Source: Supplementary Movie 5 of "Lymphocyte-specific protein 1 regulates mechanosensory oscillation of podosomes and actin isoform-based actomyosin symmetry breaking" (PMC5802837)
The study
The authors work with primary human macrophages, grown from blood monocytes, and ask how two proteins that associate with actin and myosin IIA, LSP1 (lymphocyte-specific protein 1) and supervillin, act in the cell cortex and in podosomes. Podosomes are dot-like, actin-rich adhesion structures on the underside of these cells.

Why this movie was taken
It follows both proteins together in one living cell. The macrophage overexpresses GFP-LSP1 (green) and supervillin-RFP (red); the main text refers to the supervillin construct as SV1-830, its N-terminal part, so the exact construct is not certain. There is no separate actin marker. Three panels show the same cell: left green, middle red, right the merge, where overlap looks yellow to orange. Spinning disk confocal, 37 °C; one frame about every 35 s, 60 frames, about 34 min, with a clock at top right of each panel. Scale bar 10 µm.

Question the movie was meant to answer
Where in the cell is each of the two proteins found relative to the other, and does this stay the same or change over time as the cell behaves?

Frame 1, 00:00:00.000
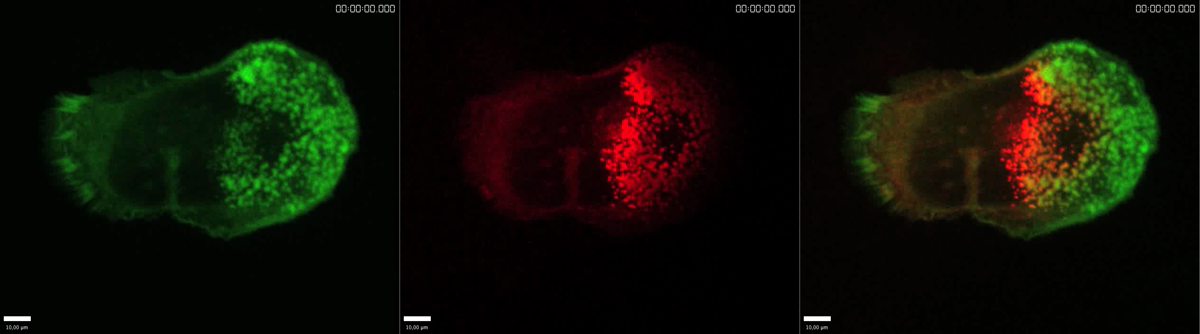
This primary human macrophage grips its substrate through podosomes, each known from other work to have an Arp2/3-built actin core, a ring of adhesion proteins and a cap of actin-associated regulators. Individual podosomes usually last minutes, and myosin IIA tension helps them pulse and dissolve. LSP1 and supervillin both associate with actin and myosin IIA, so they could compete for the same sites or tune contractility differently in different places. Following both in one cell tests whether their territories differ and whether those territories move as the cell does.

The cell is already polarized. Its podosomes crowd into the broad end around a small podosome-free hole, and both reporters mark dots there, but in unequal proportions. GFP-LSP1 dominates podosomes toward the outer rim and also lines the cortex there; supervillin-RFP is strongest along the inner border facing the cell body, with mixed podosomes between. LSP1 also marks the spiky edge of the opposite, podosome-poor end, while supervillin is only diffuse there. A faint strand reaching from one flank into the cell body carries both.

The broad end is probably the front, making the supervillin-rich podosomes the older ones nearing disassembly, but one frame cannot show direction or age. Without an actin marker, the dots are identified as podosomes by shape and location, and overexpression may exaggerate the separation.

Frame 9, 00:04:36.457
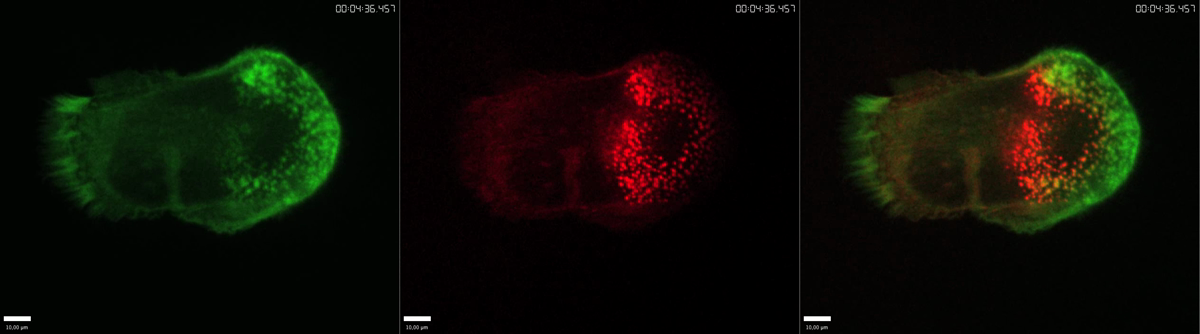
The macrophage is pulling in its broad end, so my earlier guess that this end is the advancing front looks wrong, at least for this interval. Its rim withdraws steadily by about 6 µm and smooths into a taut arc lined by GFP-LSP1, which suggests a cortex under contractile tension. The LSP1-marked spikes at the opposite end persist and reach outward by less than 1 µm.

Behind the rim, podosomes thin out and the podosome-free hole widens. The dots bordering it lose LSP1 while keeping supervillin, so formerly mixed podosomes become supervillin-dominated and the supervillin territory spreads toward the rim, while its inner border barely moves. LSP1-dominated dots fall by roughly half, and those that remain lie close to the rim. The LSP1 loss is unlikely to be bleaching alone, since LSP1 at the rim cortex brightens slightly.

At the middle of the inner border, supervillin-rich dots already begin to blur into haze, which hints that some are coming apart, although dots lifting out of focus would look similar. In other work, active myosin is enriched at supervillin-positive podosomes and supervillin promotes their turnover. The loss of LSP1 probably precedes disassembly here, but myosin is not labelled.

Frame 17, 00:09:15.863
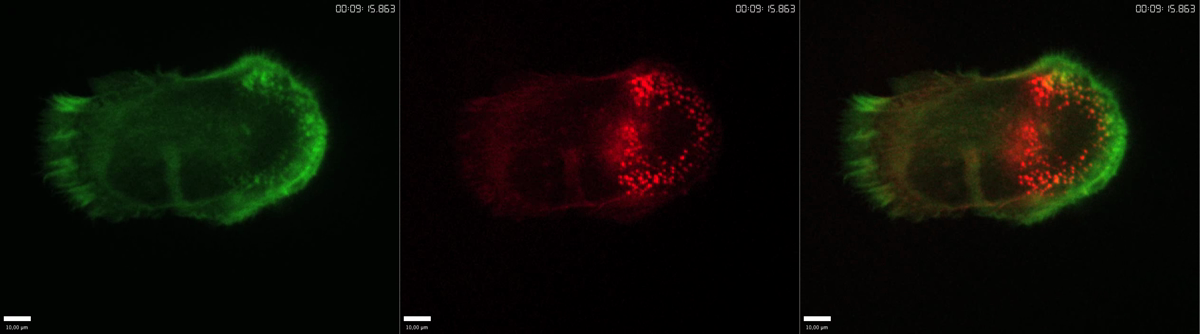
The macrophage keeps retracting its broad end, by another 4–5 µm, slowing late in the interval, while the opposite end advances only 1–2 µm. The cell is therefore shortening more than migrating. LSP1 becomes increasingly confined to a cortical band at the withdrawing rim and to bundles at the opposite end, probably because contractile actin is being gathered there. Fine fibres outside the rim resemble retraction fibres still attached to the substrate.

Podosomes are lost on both sides of the field. The LSP1-rich dots nearest the rim crowd together and merge into the cortical band as it moves inward, leaving behind it a sparse arc of supervillin-rich dots, most with little LSP1. The mixed patch at the upper flank shrinks. At the middle of the inner border, supervillin-rich dots go on giving way to haze, and little discrete structure is left there.

The inner loss supports the earlier link between supervillin enrichment and disassembly, although it does not show cause, and dots lifting out of focus could contribute to the haze. The outer loss shows that LSP1-rich podosomes also disappear here, perhaps taken up by the contracting cortex.

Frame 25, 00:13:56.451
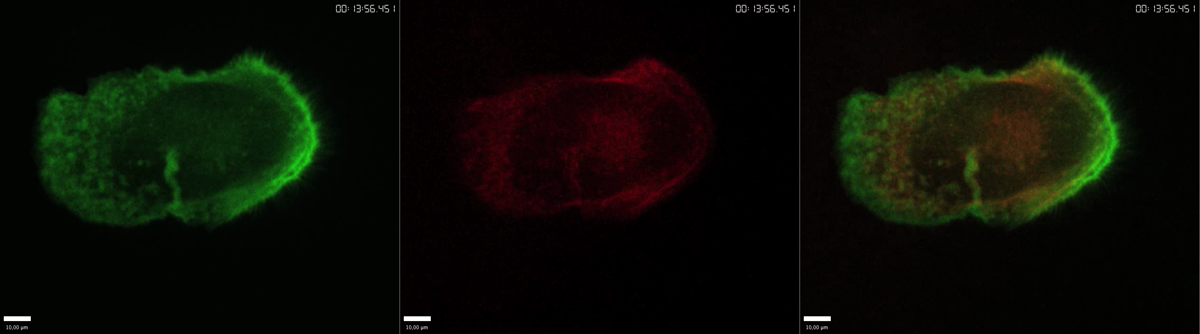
The macrophage dismantles its whole remaining podosome field while its rim nearly stalls, withdrawing only about 2 µm. The inner supervillin-rich dots go first, melting into haze, then the lower flank empties, and last the upper patch and the arc behind the rim, which vanish between about 12:12 and 13:22. Nearly all of these dots are supervillin-rich and LSP1-poor by now. Their loss fits the link between supervillin enrichment and disassembly, but the order cannot separate composition from position. Supervillin remains as a faint central haze, probably released from podosomes, and on fibres along the flanks that are probably contractile actin bundles. Total supervillin signal at the underside also falls, so some has probably left this plane. LSP1 brightens in the tightened cortical arc, so its cortical pool does not depend on podosomes.

The opposite end reorganizes as the last old podosomes disappear: from about 12:46 its LSP1 bundles dissolve and the edge rounds and spreads by about 2 µm, with mottled LSP1 outermost and weaker supervillin behind. The cell is probably reversing polarity, and the mottling could be nascent podosomes or ruffles. The strand in the cell body becomes thin and wavy; a small focus shift may contribute, but cannot explain the gradual earlier podosome loss.

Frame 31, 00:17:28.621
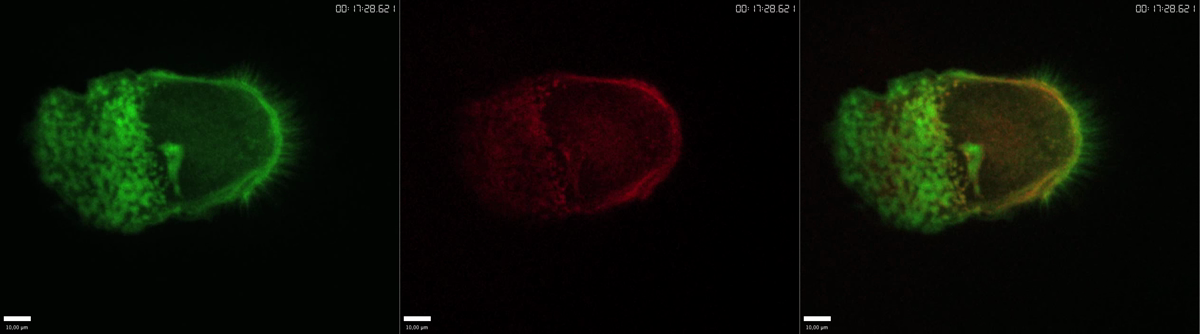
The macrophage completes its polarity reversal: with its old podosomes gone it snaps in the old front, now the rear, and builds a new podosome field at the formerly podosome-poor end. The rear retracts about 11 µm, most of it (about 8 µm) between 14:34 and 16:18, several times faster than before, then slows and leaves LSP1-marked retraction fibres. Lost adhesion probably allows this speed. The new front advances only about 2 µm. Its earlier mottling resolves into discrete dots from about 15:08 and packs densely by 16:18, favouring nascent podosomes over ruffles.

The two territories re-form in mirror image: LSP1 dominates most new podosomes, whereas supervillin marks small dots along the border facing the cell body. Those border dots are only minutes old, so position within the cell, not just age, probably sets supervillin enrichment.

At the rear, the two proteins change in opposite directions. Supervillin roughly doubles in a thin cortical arc as its central haze thins, while cortical LSP1 peaks at about 14:34 and then dims. Their separation is therefore not fixed. Supervillin probably associates with contracting actomyosin there, although myosin is unlabelled. The strand shortens into a wedge and loses visible contact with the flank, perhaps as tension is released.

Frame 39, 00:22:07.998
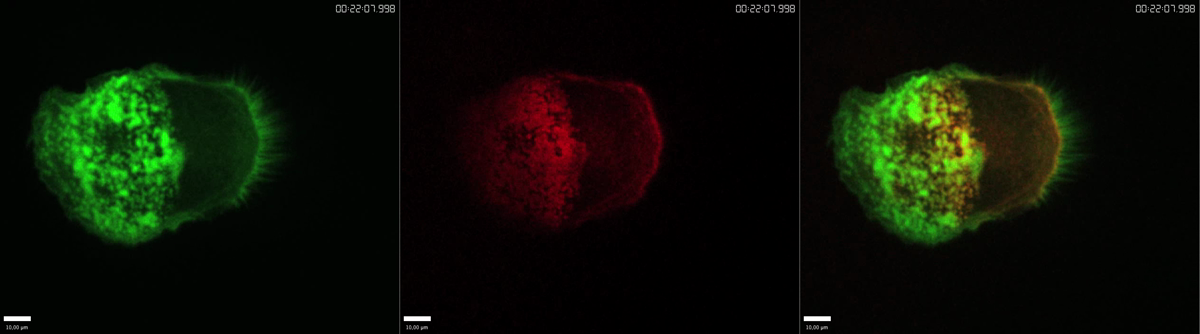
The macrophage consolidates its new podosome field and extends it toward the cell body. The inner border moves about 10 µm and meets the wedge-shaped remnant of the strand, while the flank broadens. The front's leading edge stays almost still as the rear retracts another 7 µm, so the cell compacts around its new adhesions. The field is also remodelled behind the front: LSP1-rich dots there thin out until about 20:25, opening gaps between the leading edge and the main field, then refill by 22:08.

From about 18:40, LSP1 gathers into bright clumps, larger than the smallest dots and probably clustered or fusing podosomes. Supervillin intensifies in the inner part of the field, giving many mixed podosomes there, while LSP1 still dominates toward the front. A better focus on the underside could add brightness, but would not create this pattern.

Within the field, a patch of small, LSP1-poor dots opens from about 19:14. It looks relatively supervillin-rich only because LSP1 drops more; supervillin is weaker there too, so this is probably a region of small or sparse podosomes and not a supervillin-enriched site. At the rear, cortical supervillin rises further while cortical LSP1 continues to dim, so the cortical and podosomal supervillin pools grow together.

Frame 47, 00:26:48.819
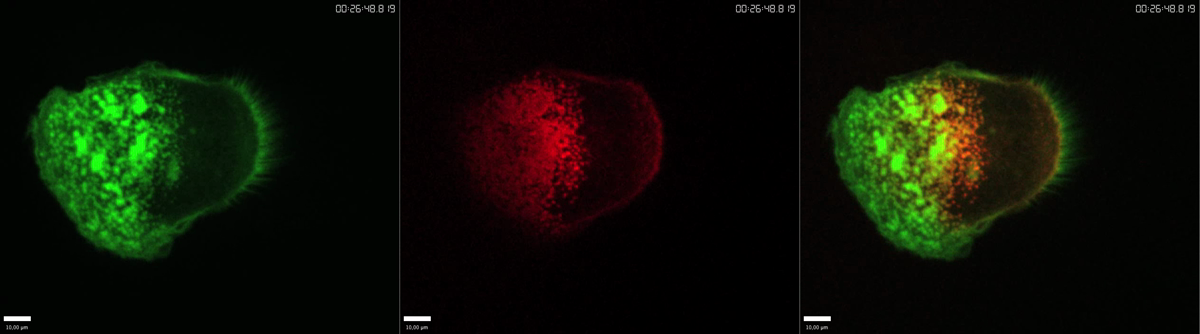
The macrophage stops retracting and sorts its new podosomes into zones again. Its rear, still trailing LSP1-marked retraction fibres, withdraws another 2 µm or so until about 24:00, then turns and re-extends by a similar distance. The leading edge barely moves, while one flank spreads by about 5 µm.

Along the border facing the cell body, mixed podosomes give way, from about 23:15 onward, to a belt of small, discrete dots that are rich in supervillin and poor in LSP1. LSP1 dims in existing podosomes there, as it did in the old field before it dissolved. The belt also extends by about 4 µm along the upper border, so some of its dots are probably new and supervillin-rich from the start. Its lowest end begins to thin from about 26:10. Farther forward, LSP1 gathers into fewer, brighter clumps that change shape within a minute or so, suggesting dynamic podosome clusters. The weak patch inside the field partly refills with both proteins, so that state was reversible.

Supervillin stays high in the rear cortex while the belt brightens, and dims only at the end of the interval, after the rear has begun to re-extend. Cortical supervillin therefore follows rear movement more closely than it mirrors the podosomes, which fits easing contraction, although myosin is unlabelled. LSP1 stays at the rear. The wedge left from the strand dims but remains.

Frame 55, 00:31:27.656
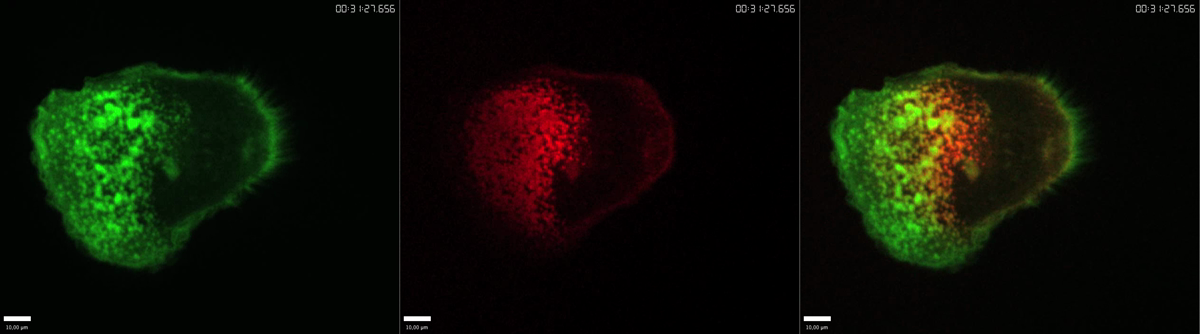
The macrophage continues to dismantle its second podosome field, again from the side facing the cell body. From about 27:20, the podosome-free gap cuts several micrometres into the lower inner border, where the supervillin-rich, LSP1-poor dots of the belt disappear, while the upper belt, of the same composition, persists. That composition has now preceded podosome loss in both fields, which strengthens the link to disassembly, but the surviving upper belt shows that it does not by itself set the moment of loss.

Farther forward, the large LSP1 clumps merge and split, then break into smaller dots by about 31:00, so they are probably transient podosome clusters. Supervillin becomes prominent among them, making more podosomes mixed, although LSP1 still dominates the outermost zone.

The rear edge re-extends by about 4 µm among its retraction fibres, and its cortex loses about a third of its supervillin but keeps LSP1. Both changes fit relaxing contraction, although myosin is unlabelled. The strand's wedge persists with LSP1 and some supervillin at the edge of the new gap.

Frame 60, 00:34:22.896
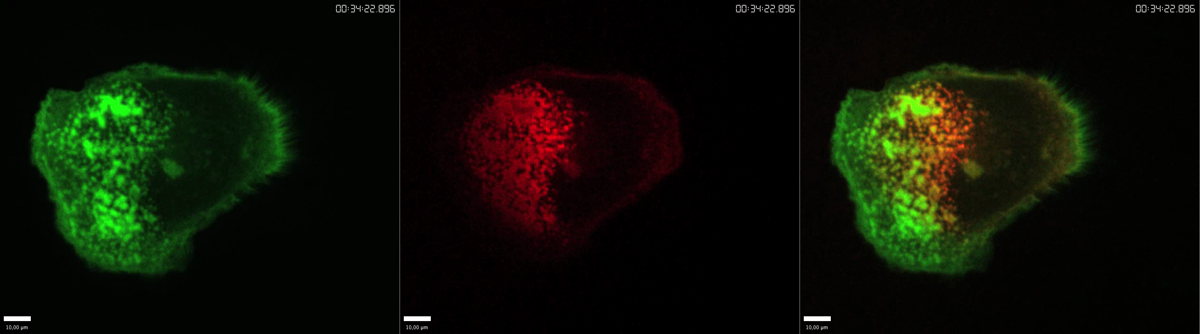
The macrophage draws its second podosome field into a narrower band instead of clearing it from the inner side alone. From about 32:00, the fine LSP1-rich dots behind the leading edge thin out, followed by those along the lower flank. They leave diffuse and cortical LSP1, while brighter LSP1 collects in shifting clusters at the upper and lower parts of the field. The outer podosomes may dissolve or join these clusters; a small focus change could hide some. If they dissolve, supervillin enrichment is not the only route to podosome loss, which fits the loss of LSP1-rich dots near the old rim in the first field.

On the inner side, the upper belt also sheds its outermost dots in the last minute or so, so the border withdraws by several micrometres there and leaves faint supervillin haze. Supervillin fills the rest of the field more evenly and its inner belt stands out less, yet the border facing the cell body still carries supervillin-rich, LSP1-poor dots. The wedge now sits as an isolated patch in the gap.

The rear edge spreads another 2 µm or so while its cortical supervillin fades further and LSP1 stays, consistent with easing contraction. Across the movie, then, the two proteins keep overlapping but distinct territories, which the cell rebuilds as it reverses polarity.

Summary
This macrophage grips its substrate through podosomes and redeploys LSP1 and supervillin as it reverses polarity. At 00:00 its podosomes fill the broad end, LSP1-rich toward the rim and supervillin-rich toward the cell body. By about 09:16 that end has retracted some 10 µm and its podosomes thin out. The remaining dots lose LSP1 but keep supervillin, while LSP1 lines the withdrawing cortex. The rim then nearly stalls as the last old podosomes vanish, between about 12:12 and 13:22. Only afterwards does the rear retract fast, about 8 µm between 14:34 and 16:18, as supervillin builds up in its cortex and LSP1 there dims.

From about 15:08 the opposite end builds a new, mostly LSP1-rich field. The rear stops near 24:00 and then re-extends, its cortex losing supervillin but keeping LSP1. A supervillin-rich, LSP1-poor belt faces the cell body from about 23:15; its lower part dissolves from about 26:10, and the field later narrows from both sides.

Supervillin probably follows contractile actomyosin and podosomes nearing disassembly, whereas LSP1 serves younger or outer podosomes and the cortex. Myosin and actin are unlabelled, so this remains inference.

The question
The movie answers clearly for this cell: the two proteins occupy overlapping but distinct territories, and these change. LSP1 dominates podosomes toward the cell edge and lines the cortex, and supervillin is enriched in podosomes facing the cell body, with mixed podosomes between (00:00, 26:49). Before the first field dissolves, its podosomes become supervillin-rich and LSP1-poor (09:16). After reversal the arrangement re-forms in mirror image, while both share the rear cortex (17:28). By 34:23 supervillin spreads more evenly through the field and has faded at the rear. Why they separate is only partly answered, because this is one overexpressing cell without actin or myosin markers, and the supervillin construct is uncertain.

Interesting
First, supervillin enters the rear cortex from about 14:00, just after the first field has gone and as retraction accelerates, peaks near 23:20 shortly before the rear turns, and falls as it re-extends. Cortical and podosomal supervillin rise together for much of this time, so a simple swap of a limited pool is unlikely; cortical supervillin may instead report contraction. Confidence is high for the timing, low for the cause. Labelling myosin IIA, with acute inhibition of contraction, would test it.

Second, LSP1 loss preceded podosome loss in the first field and the lower belt, yet the upper belt long persisted with the same composition and LSP1-rich dots near the edge also disappeared. LSP1 loss may favour dissolution without committing a podosome to it. Confidence is moderate. Tracking single podosomes with an actin marker and faster imaging, with and without LSP1 or supervillin knockdown, would test it.

Third, large LSP1 clumps form from about 18:40, then merge, split and break up. They could be podosome clusters, or LSP1 gathering on actin between podosomes or on ruffles. In other immune-cell podosome fields, coordinated actin waves span about 3 µm and last about 5 min (PMC10202956), so the clumps may also be such waves. Confidence in their identity is low. Super-resolution imaging with actin and vinculin, plus Arp2/3 inhibition, would distinguish these.

